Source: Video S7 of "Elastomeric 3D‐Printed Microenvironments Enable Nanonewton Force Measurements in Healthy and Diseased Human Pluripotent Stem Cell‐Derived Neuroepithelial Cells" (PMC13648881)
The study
The authors print soft silicone-like (IP-PDMS) scaffolds by two-photon polymerization, thin their suspended beams by wet etching, and use them as force sensors for neuroepithelial stem cells made from human iPSCs of healthy controls or of donors with a TSC2 mutation.

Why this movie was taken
It is one of six live confocal time-lapses (Videos S3-S8) of cells on the scaffold. Red is SPY650-FastAct, a live F-actin probe; blue is the scaffold's own autofluorescence. One merged panel shows an oblique 3D view: large supporting pillars, thin beams about 70 µm long between them, and groups of short micropillars on a pedestal. Z-stacks were taken over 64 h: every 4 h for the first 16 h, every 2 h for the next 28 h, then every 4 h, so frames are not evenly spaced. The printed clock and scale bar are too small to read with confidence. Whether these cells are control or TSC2 is not stated.

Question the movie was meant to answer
How do the cells and the scaffold beams look over time, and does either change in position or shape?

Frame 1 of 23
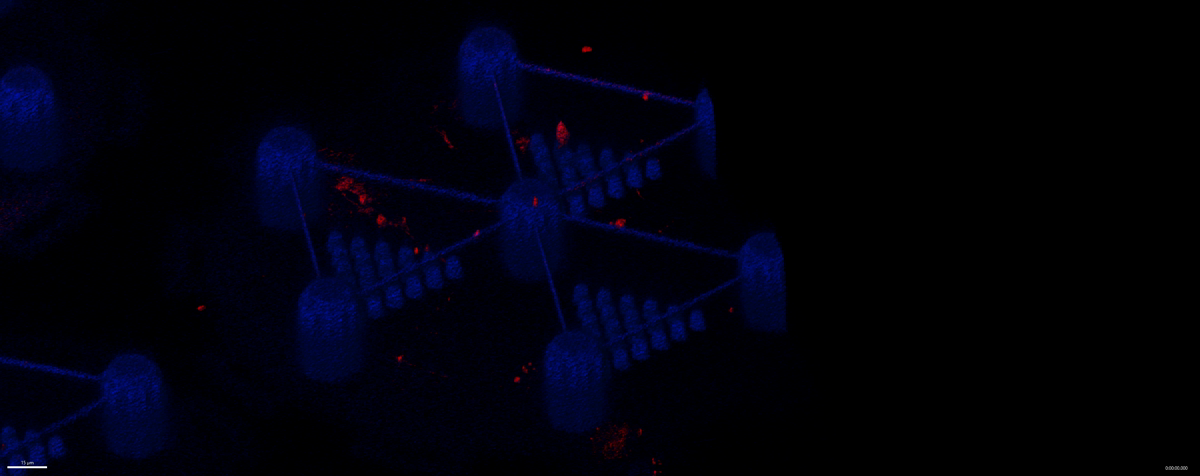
Human neuroepithelial stem cells, the iPSC-derived precursors of neurons and glia, are meeting a scaffold soft enough to respond to them. Such cells normally grip a surface through integrin adhesions, push out actin-rich protrusions and pull through actomyosin bundles; in epithelial sheets they also join neighbours through cadherin junctions backed by cortical actin. Here a thin beam held between two rigid pillars turns that pull into a visible bend, while the micropillars offer cells footholds. TSC2 normally restrains mTORC1, and its loss can alter cell size and cytoskeletal organisation, hence the comparison between donors, though this movie's genotype is not given.

At the start, the cells show little connected actin. SPY650-FastAct marks a patchy, granular cluster in the gap between one pillar and its micropillars, with thin strands linking some spots, probably a few cells beginning to spread or touch. Elsewhere there are isolated compact spots, a few at the beams, which could be small rounded cells, protrusion tips or actin-containing debris. The probe may still be loading, so faint cells could be missed. All the beams run straight between their pillars, so no cell is visibly deflecting one yet, and this serves as the reference shape.

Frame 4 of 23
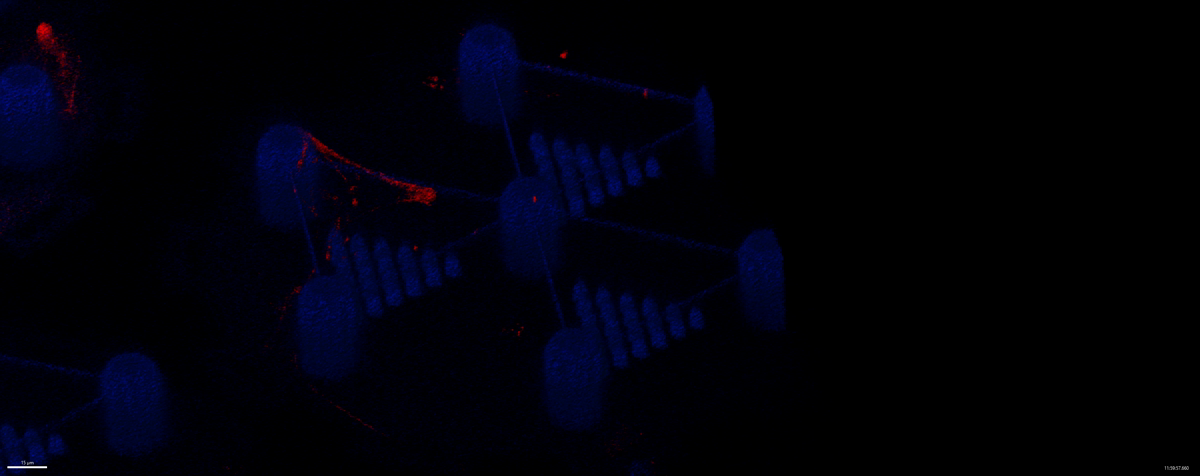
Over about 12 hours, the cells have moved from loose contact to gripping the scaffold and stretching across it. By 4 hours they covered the cap of one pillar, with actin strands slanting toward the micropillars. By 8 hours actin ran along the adjoining beam above a ragged web. Now the cap has lost most of its signal, and a continuous actin cable sweeps from the pillar's edge to a broad, actin-rich end partway along the beam, probably a spreading or migrating front. Thinner strands pass down to the micropillars and the neighbouring pillar.

The cable's inward curve resembles the free edge of cells suspended between anchors, where actomyosin tension balances adhesion; myosin itself is not labelled. The beam still looks nearly straight, so any pull is below what this view resolves, especially as its signal has dimmed. Spots that stayed fixed on the central pillar and beams are more likely debris than cells.

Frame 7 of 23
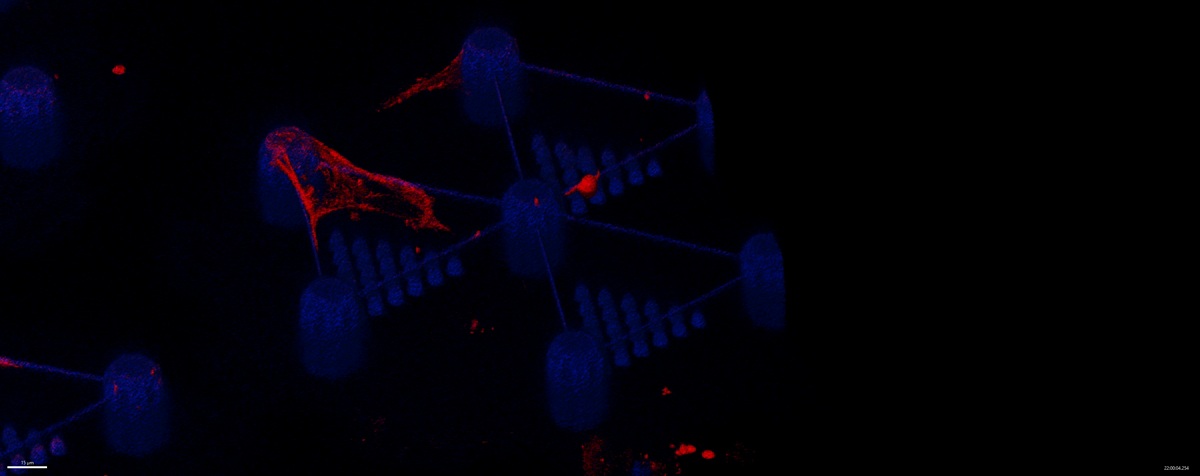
By about 22 hours the cells have organised into a suspended, actin-rich sheet wrapping the pillar cap and spanning the corner between two beams, and they now pull hard enough to bend the scaffold. The side beam bows toward the sheet by about 0.6 µm, clearest in the matching scaffold-only views, while beams without cells stay straight. Thick actin bundles run along both beams, a finer meshwork fills the middle, and the concave lower edge ends in a pointed protrusion reaching into the gap. This fits contractile edge cables balanced by adhesion at the beams, with protrusion probably driven by actin assembly. The front has widened into the gap more than it has advanced along the beam.

Actin looked weak at the two intervening time points, but the side beam was already bowed at 20 hours, when almost no actin could be seen. The cells were therefore still holding on, and poor imaging hid them; the cap's earlier signal loss was probably not cell retreat.

A tapered process now extends from the top pillar, and a compact cell with short processes sits near the central pillar's micropillars.

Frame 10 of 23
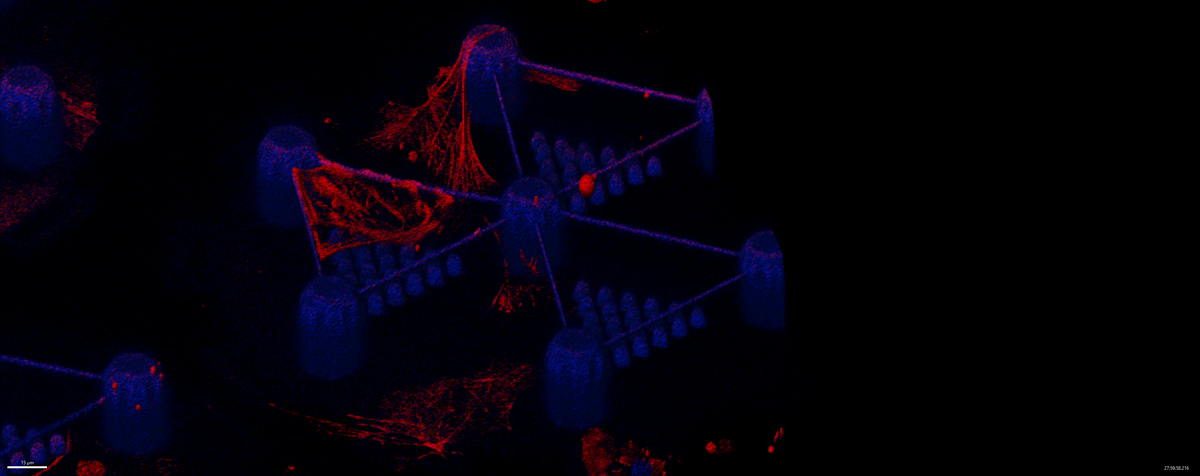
Over about six hours the suspended sheet has rebuilt itself more than it has advanced. Its pointed protrusion was withdrawn within the first two hours, the fine meshwork opened into gaps between thick strands, and actin gathered into a rounded front and a stout lower edge whose corner now sits further down the side beam. This suggests load being gathered into peripheral actomyosin cables anchored on the two beams. The side beam stayed bowed by about 0.6 µm for the first four hours, so the pull was sustained. It then halved, probably because the corner now pulls close to the beam's fixed end, where the beam is harder to bend, or because tension fell. The pillar cap is now nearly bare although signal is stronger overall, so dimming cannot explain this loss; the cells have probably shifted off it.

At the top pillar the tapered process shrank away, then within one interval a broad fan of straight bundles appeared, converging on the cap. It is probably a spread, tensioned cell, though brighter imaging may exaggerate its sudden arrival. Other cells spread on the floor below. The compact cell near the micropillars lost its processes and stayed round for hours, longer than mitosis usually takes, so poor adhesion or death is likelier.

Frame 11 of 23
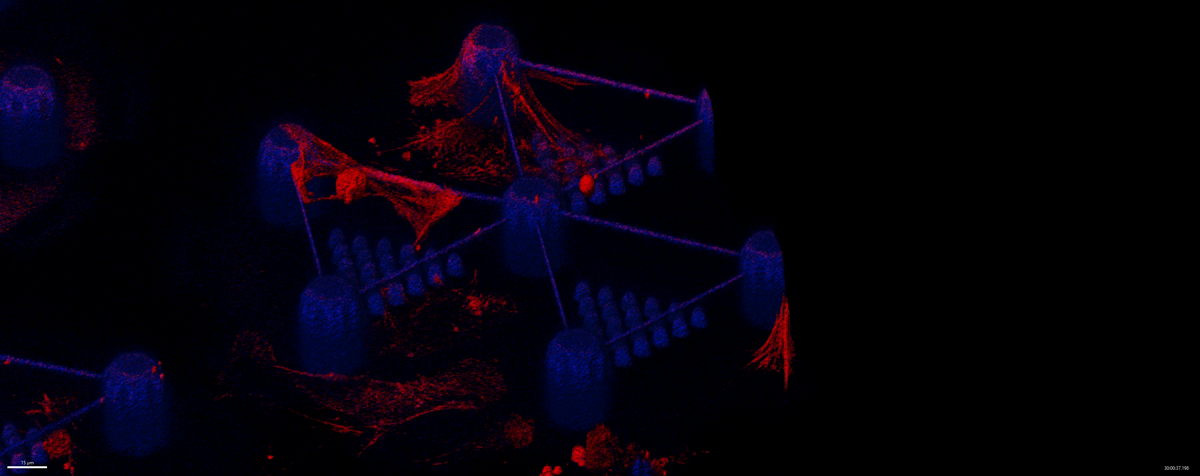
Within about two hours the suspended sheet gives up its lower anchorage on the side beam and draws back toward the pillar cap and the upper beam. Its stout lower edge is gone, the cap carries actin again, so the earlier shift off it was reversible, and a tapered extension now points to a small spot that has not moved, possibly a foothold. Probably contraction outpaced adhesion at the side beam. That beam has sprung back almost straight, from a bow of about 0.6 µm four hours ago and 0.3 µm at the last scan to about 0.1 µm now. Losing the cells' pull is the simplest reason, so the earlier bend was largely elastic.

A rounded, actin-rich body now sits within the sheet, still tethered by thin strands. Mitotic rounding, which strengthens cortical actin, would fit, and human neuroepithelial cells do withdraw their basal process to divide (PMC5290330); so would local contraction or a dying cell, and without a DNA marker only later division could decide.

At the top pillar, the fan's straight bundles have been replaced by a broad flap on one side and strands reaching the micropillars on the other, showing re-anchoring or additional cells. Another tensed fan has appeared at the pillar beyond the lower micropillars.

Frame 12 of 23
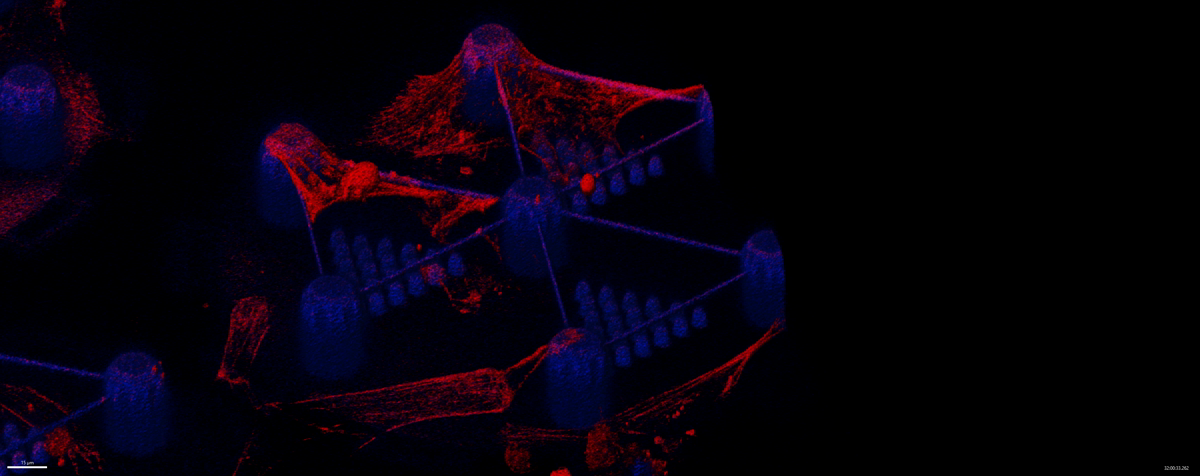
Within about two hours, the cells around the top pillar have merged their strands into a broad suspended sheet and begun to bend the beams that frame it. Actin now lines the upper beam as far as the next pillar, and a smooth concave edge curves back toward the micropillars. Beam and pillar probably serve as anchors while protrusion fills the space and contractile edge bundles keep it taut. The side beam to the central pillar bows toward the sheet by about 0.3 to 0.5 µm and the upper beam by about 0.2 µm, near the limit of detection.

The older sheet is re-anchoring rather than simply retreating, as last described: its tip advanced along the upper beam almost to the central pillar, and a thick cable meets its side beam again, which is bowed anew by about 0.4 µm. Hold and bend therefore returned together. Its extension let go of the small spot, which did not move. The rounded body persists without visible division, making mitosis less likely.

On the floor, a cell has become elongated, with long parallel actin bundles and a strand reaching a pillar cap, suggesting tension along one axis. The fan at the pillar beyond the lower micropillars has given way to a long process.

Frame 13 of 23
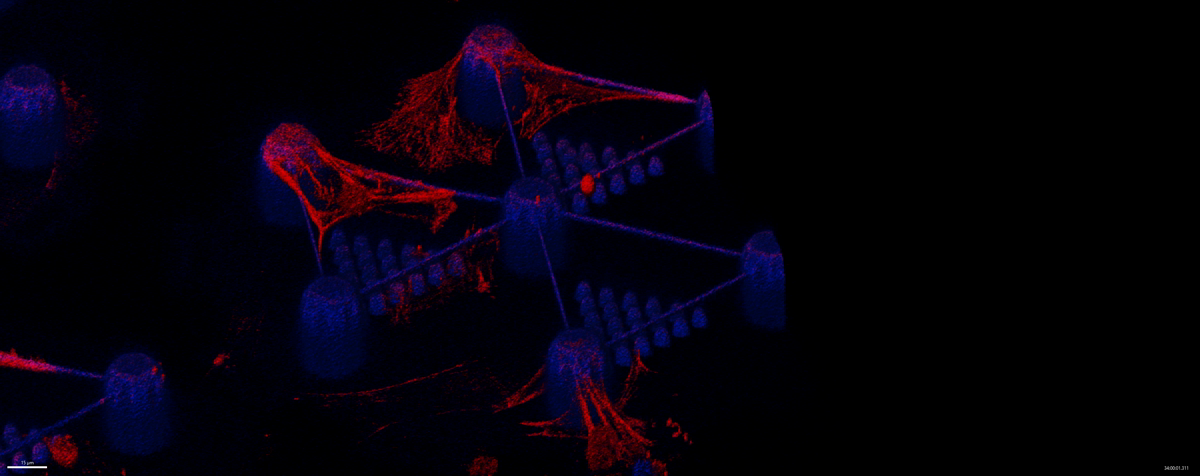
Within about two hours, the older suspended sheet has pulled its actin into a few stout struts. An opening has formed beneath the cap, the tip has drawn back from the central pillar, and the concave edge now narrows into a thin tether down the side beam. Contractile tension probably concentrates along lines between the remaining adhesions. The rounded body has given way to a flattened actin meshwork where the struts meet, which favours re-spreading after local contraction or division over death. Mitosis is therefore still possible, though no separate daughters are visible.

The top pillar's sheet has lost much of its middle and tightened toward the beam, while its opposite flank keeps a branching fringe. Its upper beam is straight again and its side beam bows only about 0.2 µm, so losing the middle of the sheet has probably lowered the inward pull. Thick bundles now run from the lower pillar to a floor-level cluster, suggesting new anchorage. The elongated floor cell has lost most of its parallel bundles, and the long process beyond the lower micropillars is gone; weaker floor signal may exaggerate these losses. Sparse actin again lines one row of micropillars.

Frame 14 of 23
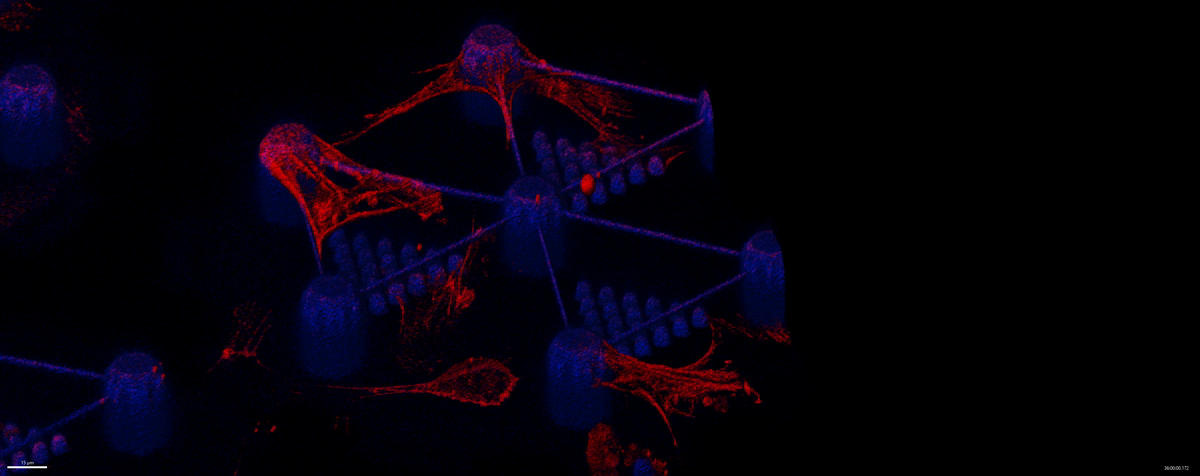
Within about two hours, the lower pillar's cells have swung their anchorage round its side. The bundles that ran down its face are replaced by a broad fan of parallel actin, with one curved cable reaching the outermost micropillar. Part of the floor cluster stays behind, so its connection was transient. Cells probably released some adhesions while tension consolidated along new ones, though an incoming cell could also explain such a rapid swap.

On the floor nearby, a cell now has a wide, actin-rimmed front facing this pillar and a long, thin tail, suggesting front-rear polarity and migration toward it; displacement is not yet shown.

The top pillar's sheet has let go of most of the upper beam, slanting instead toward the micropillars, while a strut grips the beam toward the central pillar and the branching fringe has narrowed to a strand. The older sheet keeps its anchors and only rearranges its struts. The beams around both sheets now lie straight to within about 0.3 µm, with almost no bend left in either side beam. For the top sheet this matches its lost hold; for the older sheet, attachment alone evidently does not mean measurable pull.

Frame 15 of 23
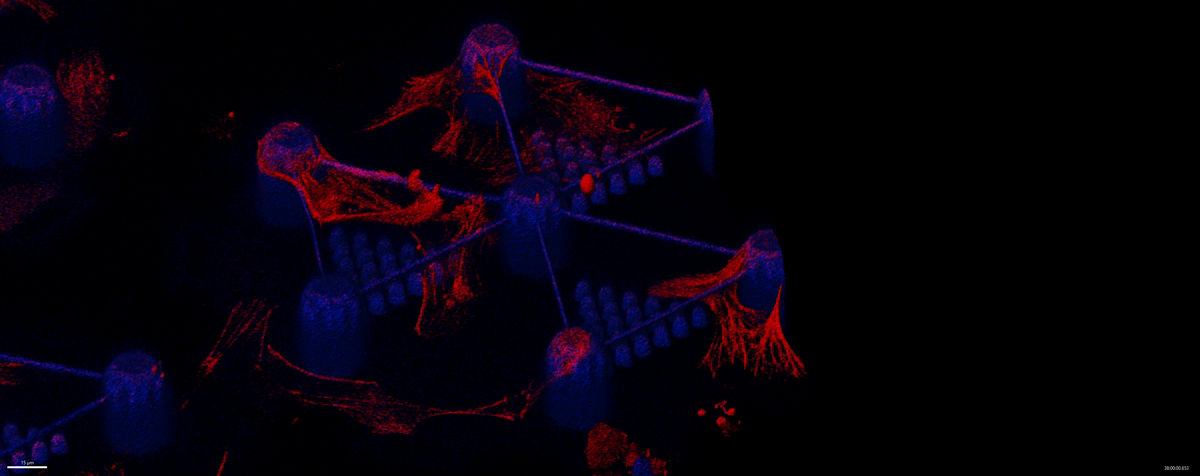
Within about two hours, the lower pillar's fan has released its hold, and strong anchorage appears at the pillar sharing its micropillar-side beam. Actin there forms a dense band toward the micropillars and bundles that splay into many tips near the floor, joined by a concave arch. This suggests traction spread over many small adhesions. The matching top view shows that beam bent about 0.5 µm toward the micropillars, near this pillar where the band crosses it. The old fan had extended toward this pillar, so its cells probably transferred, but the actin already at the pillar's base could mark a separate cell that climbed. Round fragments remain below the old fan, perhaps residue or cell debris.

The polarised floor cell is now a long, thin span whose leading strand meets the lower pillar, supporting the predicted approach. Actin on that pillar's face may belong to it or to cells left behind.

The older sheet has moved its side-beam hold up from the lower tether to a corner near mid-span, and has opened between a beam-hugging strip and a thick lower cable that ends at this corner. The side beam bows about 0.9 µm toward it, its strongest bend so far. The sheet is therefore pulling across the bay, and probably harder than before, although a mid-span load also bends a beam more easily. The top pillar's sheet has broken into separate patches, and its beams stay straight.

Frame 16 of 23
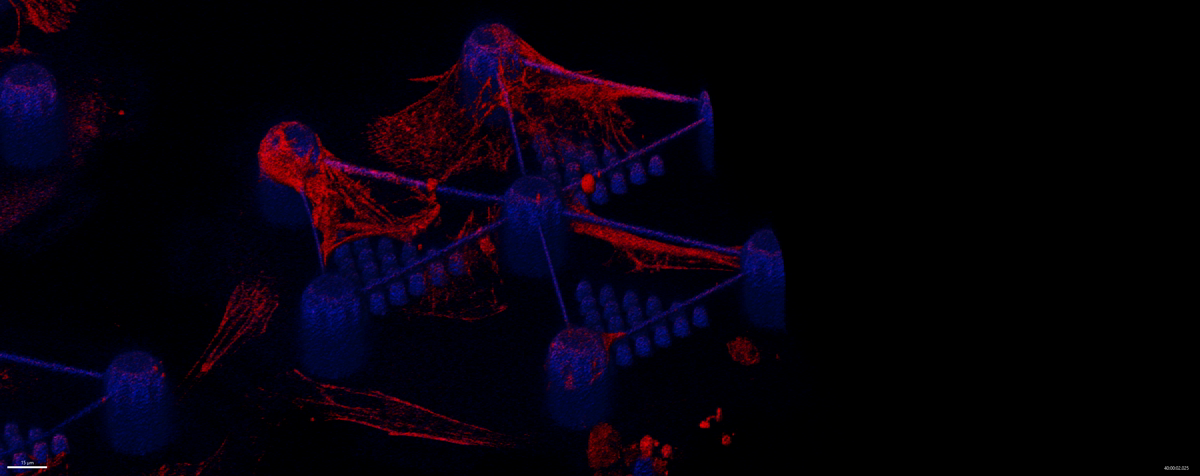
Within about two hours, the cells at the pillar beyond the micropillars have given up their floor anchorage and formed a suspended bridge to the central pillar. The splayed bundles have gone, leaving that pillar's face almost bare, while a thick actin band now runs beside the previously unoccupied beam, with a ragged fringe and a thin cable below. The earlier band toward the micropillars probably swung across as old adhesions released, and the beam it had bent is straight again. Seen from above, the bridge runs clear of its neighbouring beam and leaves the imaged volume, so its outer anchor is unknown; hanging free explains why that beam stays straight.

The top pillar's patches have been replaced by a sheet lining the upper beam again, with strands to the micropillars and a broad mesh on the opposite flank. The upper beam bends toward the sheet by about 0.5 µm in plane, and by more in the oblique view, so part of the pull may be downward. The older sheet has extended its hold back down the side beam while keeping it bowed by about 0.9 µm, so the strong inward pull has lasted or returned between scans.

The floor cell's leading strand has left the lower pillar, weakening the case for sustained migration toward it. More rounded bodies at that pillar's base could be detaching cells or debris.

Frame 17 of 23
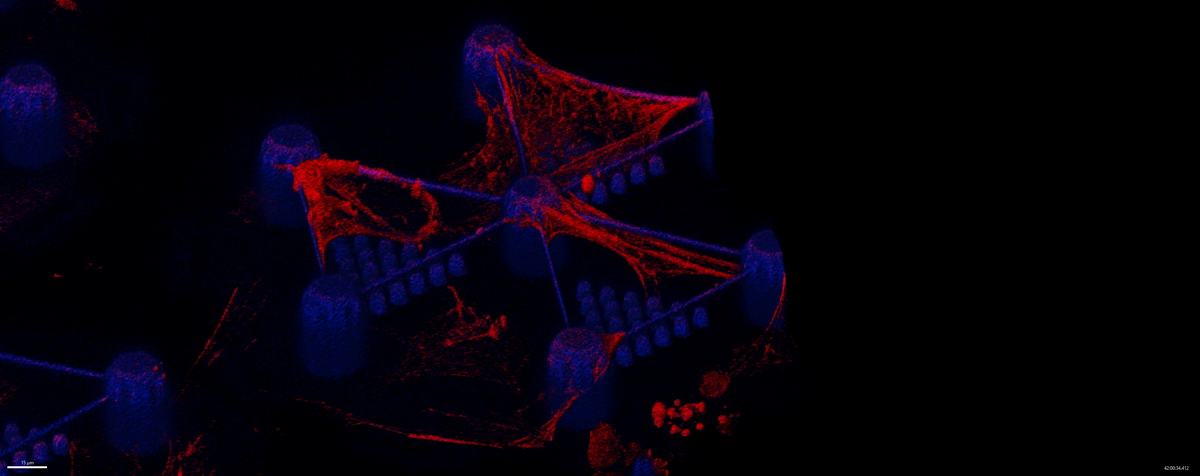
Within about two hours, the top pillar's cells have closed their sheet across the whole bay bounded by three beams and are bending two of them inward. Mesh now fills the former gaps, and a thick straight bundle follows the beam between the central pillar and its far neighbour, while the opposite flank has shrunk to a concave edge. Protrusion probably filled the space before actomyosin loaded the borders. The upper beam bows about 1.4 µm toward the sheet, nearly three times its last value, and the side beam about 0.9 µm. The same bend appears from above and obliquely in the scaffold signal alone, so overlying actin and perspective do not create it, and actomyosin pull is the likely cause.

The bridge now splays over the central pillar's cap, footing on another beam, with a cable reaching the micropillars. At its other end, a strand again runs to the floor. The older sheet keeps its anchors but hollows into rim cables, and its side beam relaxes from about 0.9 to 0.2 µm, so its pull on that beam has fallen without a visible release.

The floor cell's strand again meets the lower pillar and continues up its face, so the previous release was temporary. Nearby, a cluster of small, round actin-positive bodies suggests a dying cell fragmenting, but no death marker confirms it.

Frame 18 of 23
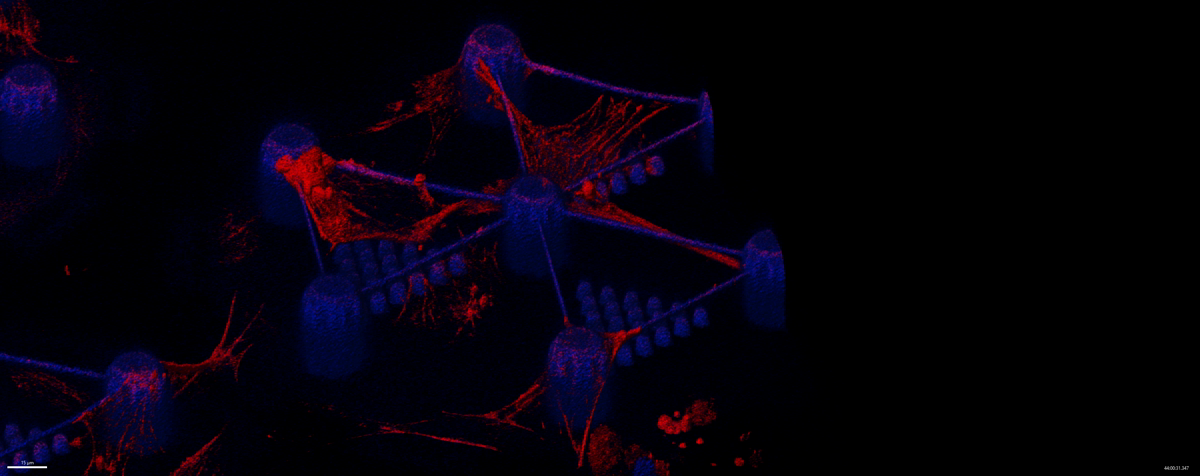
Within about two hours, the top pillar's cells have let go of the upper beam and drawn their sheet back toward the central pillar. Parallel actin strands still point toward the lost anchorage but stop short of it, resembling retraction fibres, though new protrusions could look similar. Contraction probably outpaced adhesion there, while the side beam still holds, its bow easing from about 0.9 to 0.6 µm. The upper beam stays bowed by about 1.5 µm although no actin is seen pulling on its middle, whether viewed obliquely or from above. Perspective is therefore not the cause. Thin tethers with little actin may still hold it, or the cells may have let go just before this scan and the soft polymer has not yet recovered.

The bridge has released the central cap, the extra beam and the micropillar cable, narrowing to a taut wedge that starts beside the central pillar and runs clear of its beam. The older sheet has instead gained reach: its lower cable now extends to the central pillar.

Actin newly spreads across a pillar near the floor cell, with a branching process, suggesting cell arrival or spreading. The round actin-positive bodies are fewer and more clumped, compatible with clearance or drift of debris.

